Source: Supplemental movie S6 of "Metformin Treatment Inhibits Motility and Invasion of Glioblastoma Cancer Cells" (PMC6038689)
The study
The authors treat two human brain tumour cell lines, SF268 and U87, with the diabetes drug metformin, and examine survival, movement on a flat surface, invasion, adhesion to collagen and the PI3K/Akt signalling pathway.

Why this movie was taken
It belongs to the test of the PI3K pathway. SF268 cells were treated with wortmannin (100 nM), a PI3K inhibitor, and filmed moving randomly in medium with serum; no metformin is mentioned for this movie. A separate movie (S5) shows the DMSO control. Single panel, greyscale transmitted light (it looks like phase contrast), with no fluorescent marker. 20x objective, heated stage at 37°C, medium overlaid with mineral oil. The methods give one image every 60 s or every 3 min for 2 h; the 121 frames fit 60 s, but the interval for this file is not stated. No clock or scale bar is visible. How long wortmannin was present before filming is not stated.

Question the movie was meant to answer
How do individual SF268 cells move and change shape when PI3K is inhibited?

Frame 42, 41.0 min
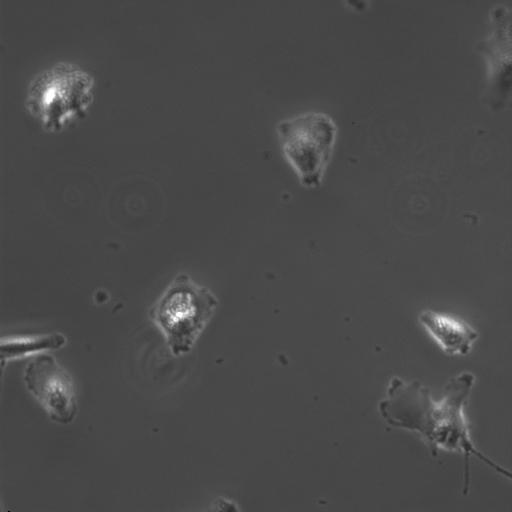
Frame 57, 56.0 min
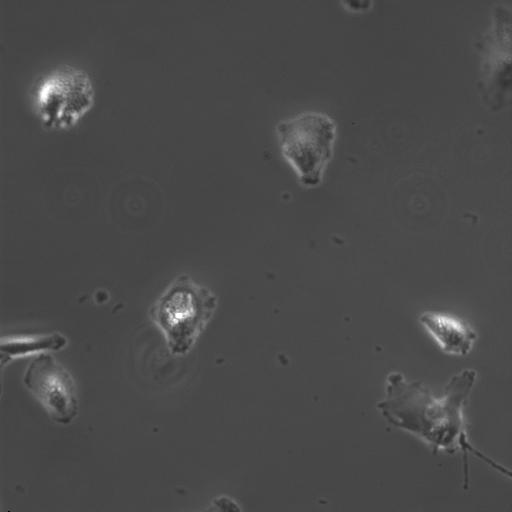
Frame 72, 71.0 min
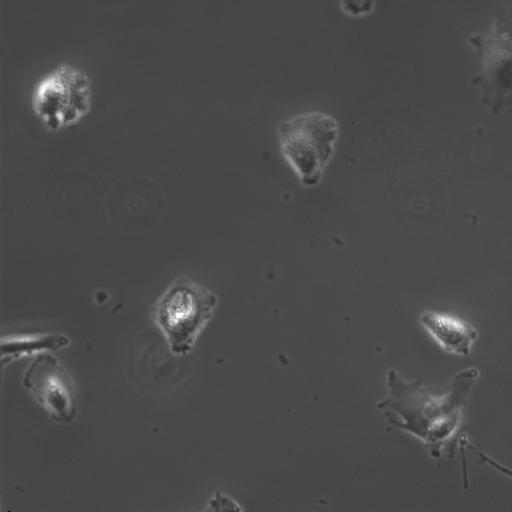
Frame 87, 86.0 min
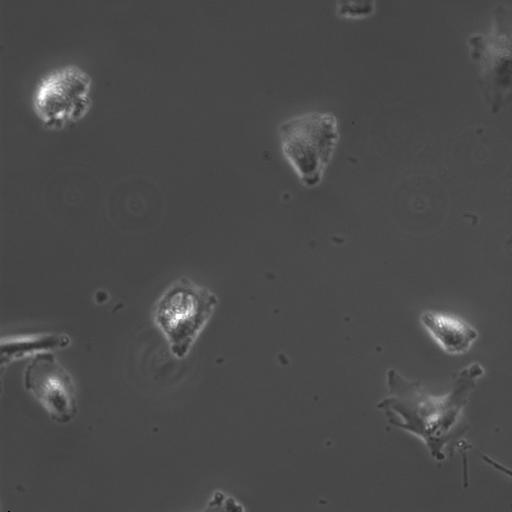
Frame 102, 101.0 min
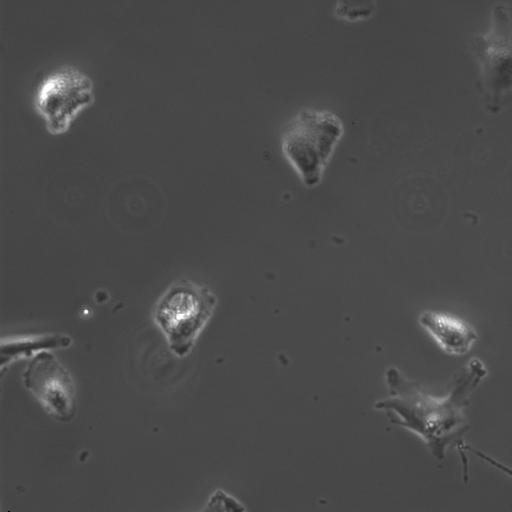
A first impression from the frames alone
One arm keeps lengthening while the cell body creeps toward a different lobe. Seen: the right lobe narrows from about 41 min and its tip then gains ground fairly steadily to 120 min. By eye the total is on the order of a nuclear width. Over much of the same period the nucleus slides toward the other, larger lobe, whose outer edge gains little. The most persistent protrusion in this cell is therefore not the one the body follows. This qualifies the summary's statement that no protrusion is sustained: narrow protrusion lasts, broad protrusion does not. Established: body movement depends on adhesion and contraction as well as on protrusion. Inference: under wortmannin the arm may extend by a route that needs little PIP3, such as formin or microtubule growth, without a strong enough adhesion link to pull the body.

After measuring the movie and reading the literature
Growing cell arm does not steer the body
In one drug-treated brain tumour cell, a narrow arm lengthened for much of two hours while the nucleus moved roughly sideways to it, toward other arms; whether the drug causes this was not tested.

The test that matters most is missing: nuclei and arms were not tracked together in control cells, and no adhesion or cytoskeletal marker exists. What follows describes one of one wortmannin cell measured; cause and drug dependence are open.

A migrating cell often has several fronts, and its body need not follow the one that grows most. In this SF268 cell, after removal of a small drift that ends by frame 20, the right arm's tip advances 17 px between frames 42 and 121, and 27 px over the movie. The later gain is a little less than one nuclear width. Growth begins near frame 20, slows near frames 50-60 and stops near frame 105, so the reader's 'from 41 to 120 min' is not exact. Over frames 42-121 the ring taken as the nucleus moves 18 px at 159 degrees, roughly at right angles to the arm. It neither follows the arm nor clearly retreats. The dark rear mass moves at 127 degrees, partly toward the arm, so not all of the body is decoupled.

The contrast with the other lobe is weaker than claimed. That lobe collapses into two narrow horns. Its middle gains 4.5 px, but its upper horn gains 14-16 px, nearly as much as the arm, though less steadily. The nucleus therefore moves toward a region that also has a growing protrusion.

The account I prefer, at about even odds, is tail retraction plus competition among several arms. The rear pulls in from the first frames, the nucleus already moves away from the tail before the arm narrows, and it later heads between the two left horns. Against it, the nucleus does not speed up when the body parts from its tail fibres around frames 60-75; it slows.

Drug specificity is not supported. By eye, about 5 other cells in the same field grow no such arm. One of three control cells inspected, in untreated S1, collapses its lobe to an arm that then grows, but only about 9.5 px, partly regrowth. Two DMSO cells show none. Formin- or microtubule-driven growth is speculation; in WAVE-complex-deficient fibroblasts narrow protrusions pull the body.

The source paper plots only net distance under wortmannin (Fig 5c; text). Competition among arms is known, as is a stabilising role of PI3K; Welf 2012 could not be opened. This is a single example of a known kind, of low interest by itself.

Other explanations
Figures are separate likelihoods of contributing, not exclusive.
1. PI3K inhibition stops fronts spreading sideways, leaving narrow arms (about 25%). For: both broad fronts of this cell narrow under wortmannin; a paper I opened says PI3K stabilises lamellipodia without changing initiation frequency. Against: about 5 other wortmannin cells in the field show no such arm by eye, an untreated S1 cell collapses its lobe to a growing arm, and drug exposure time is unknown.
2. Formin- or microtubule-driven arm with weak adhesion, the reader's inference (about 10%). For: fairly steady narrow growth. Against: nothing here reports these; in Nckap1-null fibroblasts narrow protrusions adhere at the tip and pull the body. Untested.
3. Passive remnant left as the body moves (about 5%). Against: the tip itself gains 17 px over the substrate.
4. Drift or focus artefact (under 3%). Against: almost no drift after frame 20.
5. Guidance by the compact cell above (about 5%). For: the arm ends near it. No contact was established; untested.

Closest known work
Nearest opened: PMC12757058, branched cells whose direction is set by competition among winning and losing arms. Same: the body takes one direction among several arms. Differs: endothelial cells and macrophages on hexagonal networks; losing arms oscillate.
PMC3914813 (opened): a stabilised lamellipodium can take over direction; citing Welf et al. 2012, PI3K stabilises lamellipodia and inhibition does not reduce initiation. Differs: a model; no nuclear tracking in the passages read.
PMC7407199 (opened): Nckap1-null fibroblasts extend long narrow protrusions that adhere at the tip and pull the body. Same: narrow protrusion without lamellipodium. Differs: the body follows it.
PMC3317800 (Welf et al. 2012): not opened, unavailable. Probably the closest of all; recalled from memory as PI3K being needed for lateral spreading and stabilisation of branches, a lead only.
PMC2229861 and PMC4866398: abstracts only.
Left as new: only one SF268 example under wortmannin, with measured directions.

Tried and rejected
Whole-frame registration (contaminated by cell motion; static specks used instead). Automatic arm-tip detection (caught the neighbouring cell before about frame 80; its later values, about 7 px in frames 81-118 at the lowest threshold, agree with the kymograph). Bright-dot track (11 px at 123 deg in frames 42-121; slid onto the halo at the notch). Left edge at 168 deg (slope -0.11 px/frame, threshold jumps; discarded, but it does not support left-horn growth). S2 and S5 kymograph edges were noisy; S2 rates are approximate and S5 was judged by eye. The S1 collapse at frames 72-74 is confined to that cell (difference 4.4-6.7 against 2.0-2.3 elsewhere), so not a whole-frame splice. Searches on branching in glioma and wortmannin in glioma found no direct match. The tool budget is spent, so tracking nuclei in control cells, the missing test, could not be run.

